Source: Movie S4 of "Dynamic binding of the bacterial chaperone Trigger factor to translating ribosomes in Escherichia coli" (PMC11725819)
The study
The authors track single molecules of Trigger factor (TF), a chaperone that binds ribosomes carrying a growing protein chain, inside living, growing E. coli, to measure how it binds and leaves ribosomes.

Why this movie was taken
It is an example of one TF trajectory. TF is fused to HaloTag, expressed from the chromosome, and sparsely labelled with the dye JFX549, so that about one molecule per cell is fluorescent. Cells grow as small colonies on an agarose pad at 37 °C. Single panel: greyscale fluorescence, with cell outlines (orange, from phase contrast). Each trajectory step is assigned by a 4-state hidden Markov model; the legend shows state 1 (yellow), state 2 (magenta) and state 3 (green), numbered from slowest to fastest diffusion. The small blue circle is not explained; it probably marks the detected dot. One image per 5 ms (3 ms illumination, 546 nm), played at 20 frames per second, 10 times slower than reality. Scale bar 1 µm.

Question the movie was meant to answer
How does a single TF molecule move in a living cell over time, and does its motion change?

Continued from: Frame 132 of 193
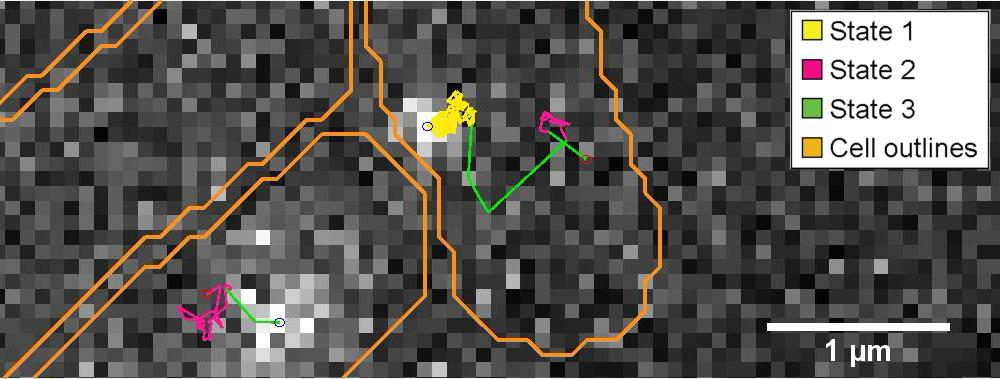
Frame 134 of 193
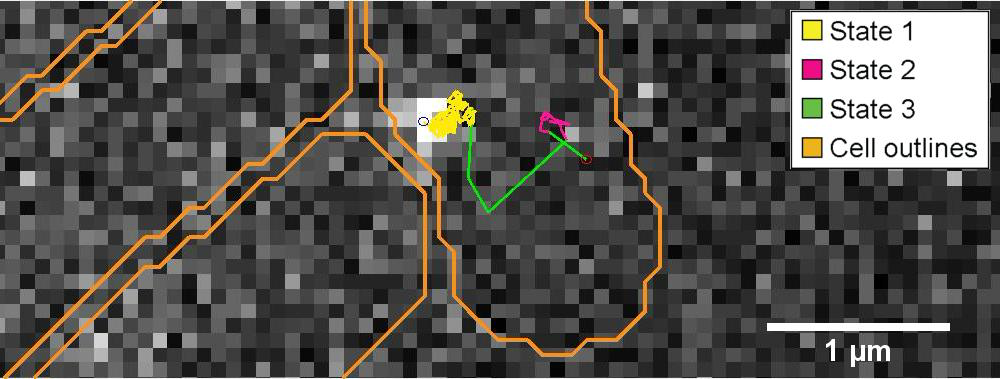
In the neighbouring cell, the labelled TF has most likely lost its dye to photobleaching: its bright spot disappears within one 5 ms interval, stays absent in the next image, and its track ends. The protein itself presumably persists, now as invisible as the unlabelled pool. A dye blink, or a freed TF diffusing out of focus or past the nearby edge of the view, could look similar. Loss in so abrupt a step favours one fluorophore over the several overlapping molecules I had considered, although the signal was about three times brighter than the first TF, so a second dye is not excluded. Its final image was already dim and scattered, perhaps from bleaching during the exposure, so my earlier reading of release rests on little more than one reliable step.

The first TF remains on its second partner, now for about 575 ms. It shifts only about 0.03 µm in 10 ms and stays in state 1, with a compact, bright spot in the last image, so its carrier is still barely moving.

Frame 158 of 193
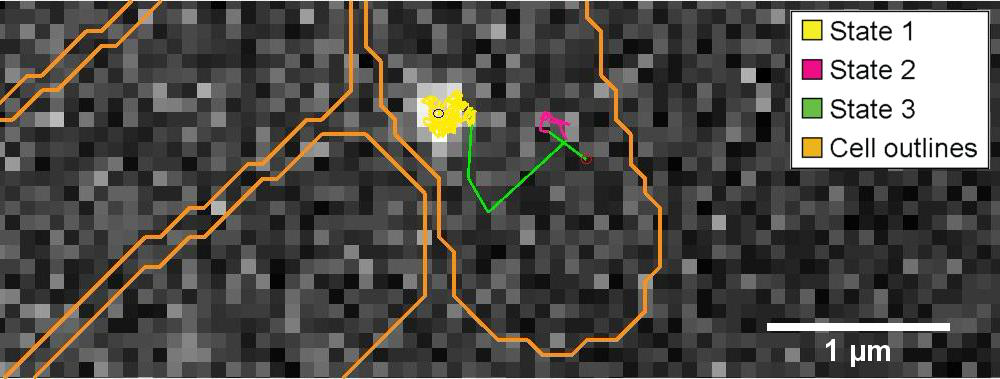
TF is still on its second partner after another 120 ms, so this visit now totals about 695 ms, more than ten times the first. Every added step is state 1. TF wanders up to about 0.15 µm along the nearby side wall, away from the pole, then drifts back inward, for a net shift of about 0.1 µm. Its signal dims and recovers near the same place, so fading again does not mark release.

TF is about 0.2 µm from its capture site, no farther than around 405 ms. The overall mobility is thus nearer 0.01 than 0.02 µm²/s. Mild caging of a polysome by crowding or the nucleoid, an idea I had weakened, is again plausible, but one random path cannot prove it. Elongation could add about twelve amino acids, which fits TF guarding part of a chain's synthesis.

The lost neighbour gains no new track, which favours bleaching over a brief blink, though exit from view remains possible.

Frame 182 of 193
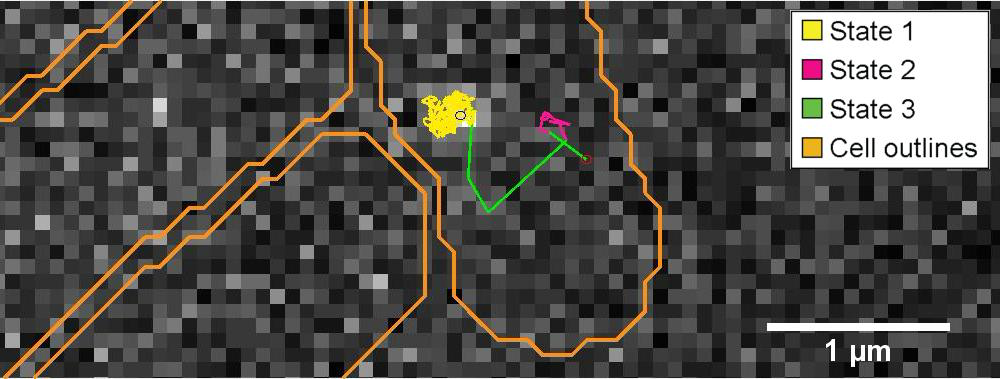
TF remains on its second partner for another 120 ms, so this visit now lasts about 815 ms, roughly twelve times the first. Every newly drawn step is state 1. TF wanders away from the pole, moves inward with some backtracking, and ends within about 0.1 µm of its capture site.

Over the whole stay TF has kept to a patch about 0.3 µm across, part of which is localization error. This return modestly supports a caged carrier, perhaps a polysome hemmed in by crowding or linked to the nucleoid through an mRNA still being transcribed. An unconfined carrier at about 0.01 µm²/s could also have stayed this close.

Elongation could add about fourteen amino acids in this time, fitting partial escort of a nascent chain. TF might instead hop between neighbouring ribosomes on one polysome, unseen if each hop is brief. Its light is spread in several images and dim in the last, but without a fast step this does not indicate release.

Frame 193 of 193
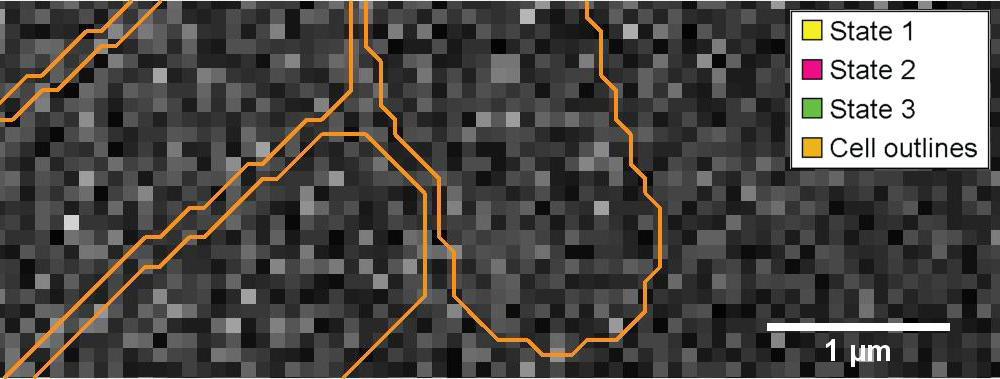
TF has most likely lost its dye to photobleaching while still on its second partner. Its track ends about 860 ms into the visit, with the spot still clear. In the next image a fainter trace remains within about 0.1 µm of that last position, and 5 ms later nothing is left. Until then every drawn step is state 1: TF strays about 0.14 µm, returns partway, and shows no fast step. The trace in place is what bleaching partway through an exposure would leave. A freed TF at its earlier mobility would more likely have moved a few tenths of a micrometre, though release combined with defocus, or a blink, is not excluded.

The second stay is therefore cut off by the dye, and 860 ms is only a minimum, whereas the first, about 65 ms, ended in visible release. That minimum allows about fifteen amino acids of elongation, compatible with partial escort of a nascent chain, though ribosome and chain stay unseen.

This one TF thus alternated between free search, a brief slow visit and a much longer, slower one. Typical binding times need many such tracks, corrected for bleaching.

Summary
Trigger factor (TF) diffuses through the cytoplasm, docks beside the ribosome exit tunnel, shields the emerging chain, then leaves to search again. Here one TF opens with a single fast state 3 step (0–5 ms). It then slows to state 2 until about 70 ms, staying within a patch about 0.15 µm across. It breaks free for four state 3 steps (70–90 ms), moving at roughly 4 µm²/s, and is captured about 0.4 µm from its first site. From about 90 to 950 ms it remains in state 1, wandering within about 0.3 µm at roughly 0.01–0.02 µm²/s, close to the 0.02 µm²/s reported for *E. coli* polysomes (PMC4488752). A fainter trace stays near the same place at 955 ms and is gone by 960 ms, most likely through photobleaching, so this visit lasted at least 860 ms, enough for about fifteen amino acids of elongation. In the neighbouring cell, labelled TF moves slowly in state 2 for at least 155 ms, takes two state 3 steps and vanishes by about 660 ms. No ribosome or nascent chain is visible.

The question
A single TF molecule alternates between fast diffusion and slow, probably bound motion, and it switches within about one 5 ms image. The movie answers clearly that motion changes. Frames 2–6 show slowing, frames 15–19 show release and free movement, frames 19–26 show recapture, and frames 26 to about 191 show the long slow stay. It answers only partly what the changes mean, since the partner is unseen. The companion movies help: an example of the FRK/AAA mutant, which cannot bind ribosomes, makes only state 3 steps for about 0.5 s, while another normal TF switches between states 2 and 3. Their legends read state 1 as long and state 2 as short binding to ribosomes carrying nascent chains, and state 3 as free TF. In this movie, states 1 and 2 overlap in step length, so their difference rests on the model and on net displacement over time. Bleaching cuts off the second stay, so one track cannot give typical binding times.

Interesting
1. TF's two visits differ greatly: about 65 ms in state 2, ending in release, and at least 860 ms in state 1. They could be a probing visit and escort of a nascent chain. In vitro half-times of 0.06 to 1.7 s on ribosomes carrying 75-residue chains (PMC11235164) bracket both. Confidence is low to moderate, because these are single events and the neighbour's state 2 lasted at least 155 ms. Puromycin, which releases nascent chains, should shorten or remove the long stays.

2. TF's second carrier repeatedly returned toward its capture site near a side wall, which could mean a polysome caged by crowding or tethered by mRNA still being transcribed. Confidence is low, since free diffusion at a polysome's usual mobility could also keep it close. Imaging TF with labelled ribosomes and nucleoid, and depleting mRNA with rifampicin, would test this.

3. TF was recaptured after only about 20 ms, entering state 1 with no assigned state 2 step first. Rapid search and direct engagement are possible, but one event is weak evidence and a very brief intermediate could be missed. Many tracks with faster imaging, and varied TF levels, would measure search times and transition order.

